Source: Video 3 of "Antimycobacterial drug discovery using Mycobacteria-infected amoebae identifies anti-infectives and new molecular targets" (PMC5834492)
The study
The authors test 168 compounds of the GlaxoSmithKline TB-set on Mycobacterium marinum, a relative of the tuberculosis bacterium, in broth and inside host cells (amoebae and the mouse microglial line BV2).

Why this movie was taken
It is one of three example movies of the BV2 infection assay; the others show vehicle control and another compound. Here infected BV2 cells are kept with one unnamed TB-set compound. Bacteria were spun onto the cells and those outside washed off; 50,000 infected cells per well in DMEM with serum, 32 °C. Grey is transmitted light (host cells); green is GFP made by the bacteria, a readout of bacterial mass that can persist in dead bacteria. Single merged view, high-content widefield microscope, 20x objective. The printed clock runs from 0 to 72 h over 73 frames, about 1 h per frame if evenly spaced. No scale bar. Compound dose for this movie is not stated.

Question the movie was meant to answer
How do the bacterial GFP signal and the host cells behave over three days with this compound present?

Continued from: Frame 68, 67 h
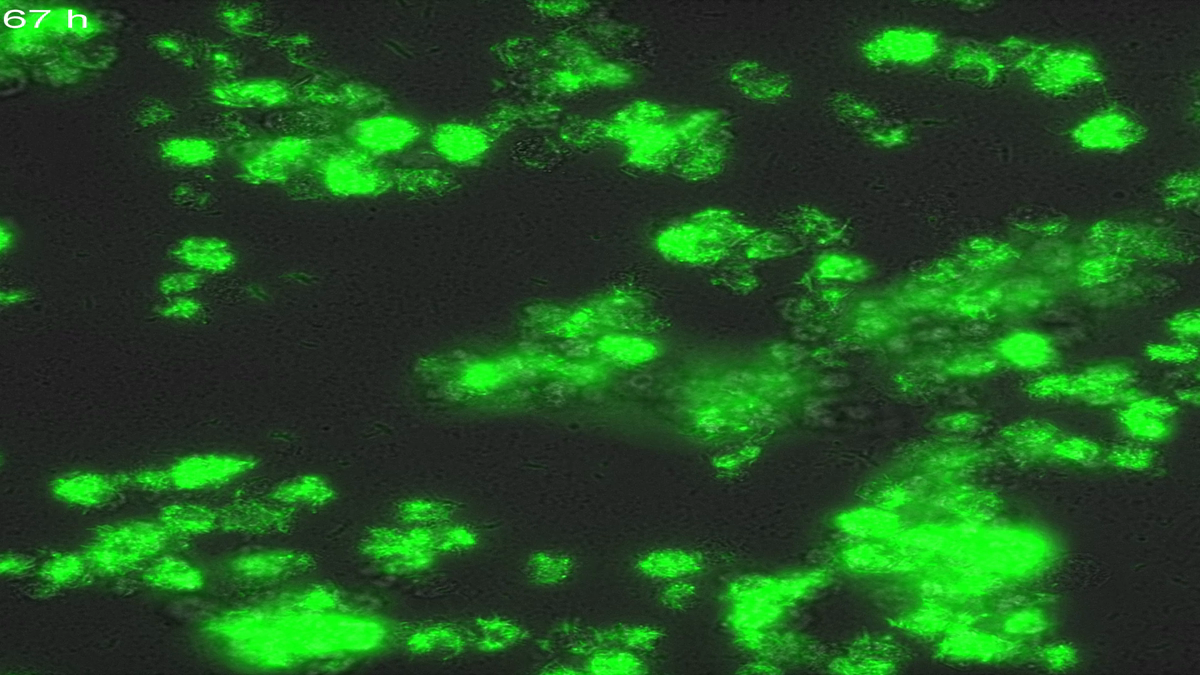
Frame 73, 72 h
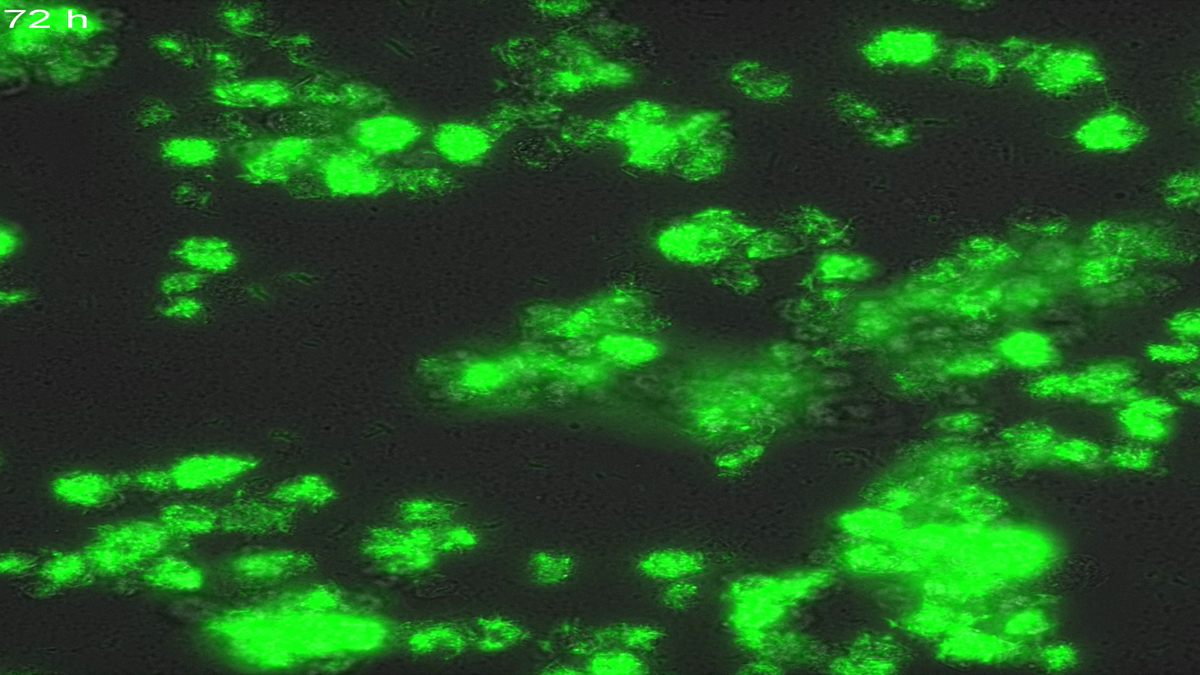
The system has essentially come to rest. No recognisable microglia move, shrink or rupture between 67 and 72 h, and the bacterial masses keep their positions and ragged outlines. Their stillness supports the earlier view that live hosts drove most of the regrouping. With few if any intact hosts left, bacteria are now probably exposed among cell remains, though dense piles could hide survivors.

Bacterial GFP rises by only 2 to 3% in these five hours, the slowest pace of the movie. Exhausted medium, crowding or loss of hosts could slow growth, and saturation in the densest masses hides part of any remaining increase. Still, the field carries about a third more GFP than at 40 h, and masses exposed for more than a day have brightened over that time, so bacterial accumulation outlasted the hosts.

GFP never falls, so there is no sign of clearance, but stable protein can outlast viability. Over three days, bacterial GFP increases roughly fourfold with this compound present while the microglia are lost. The vehicle movie shows a similar fold rise and earlier host loss, so this compound neither suppresses bacterial accumulation nor visibly hastens host death; viability needs a separate test.

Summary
*M. marinum* accumulates inside phagocytes that shelter and carry it, and goes on accumulating after they die. At 0 h most BV2 microglia have intact borders and carry uneven bacterial loads. Bacterial GFP roughly doubles by 18 h, including in masses that brighten in place, and keeps rising more slowly to about four times its starting level at 72 h. Motile microglia meanwhile gather infected cells into piles, which concentrates the bacteria. Host death begins early: a heavily loaded cell loses its border within the first hour and a lightly infected one by 8 h. It becomes widespread from about 20 h among heavily and lightly loaded cells alike. Several deaths run as shrinkage or blebbing followed by border loss, over one to seven hours, as in apoptosis with secondary necrosis, though no marker identifies the pathway. By 58 h few microglia look intact, and by 67 h almost none. Exposed masses stay clumped but brighten, with field GFP rising by about a third from 40 to 72 h. Between 67 and 72 h the masses stay fixed and GFP rises only 2 to 3%.

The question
With the compound present, bacterial GFP rises throughout, fastest early and slowest at the end, and never falls. Host cells go from mostly intact at 0 h to few at 58 h and none clearly recognisable at 72 h. The vehicle movie shows a similar course: about twofold GFP at 18 h, about 3.5-fold at 72 h, and few intact hosts by about 45 h. The compound therefore shows no visible anti-infective effect here and no visible acceleration of host death. The supplement describes it as pro-infective. Total GFP ends higher than with vehicle, but this field also started with nearly twice the GFP, so one field cannot show extra growth. In the movie with the anti-infective compound, GFP stays low and many microglia remain intact and motile to 72 h, although its starting load was much lower. Saturation, out-of-focus piles and persistent GFP limit the reading of bacterial mass, and viability is unknown.

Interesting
First, bacteria keep accumulating GFP after host rupture. The large central mass doubles its GFP after its host fails in the first hour, and a cell that ruptures at about 41 h gains roughly half again by 72 h. In human macrophages *M. tuberculosis* grows as a clump in dead cells, faster than in live ones or in medium (PMC5319838). The same may happen here. I am fairly sure of the rise and moderately sure it is growth. Lone rods outside cells form no obvious colonies, which would fit a benefit from cell remains. A death dye with colony counts, and host-free culture in fresh or spent medium, would test this.

Second, lightly infected microglia also die. Toxic neighbours, released bacterial factors, culture stress or the compound could be responsible. Similar loss with vehicle means the compound is not required, and survival in the anti-infective movie argues against culture time alone. I am fairly sure of the deaths. Uninfected cells with compound or filtered conditioned medium, plus annexin V, a membrane-impermeant dye and caspase inhibitors, would help separate these.

Third, microglia gather into infected piles before dying, and movement stops when they do. This could create dense bacterial reservoirs. Active recruitment is only moderately likely, because weak attachment could do the same. Tracking differently labelled infected and uninfected cells, with migration inhibitors, would test it.

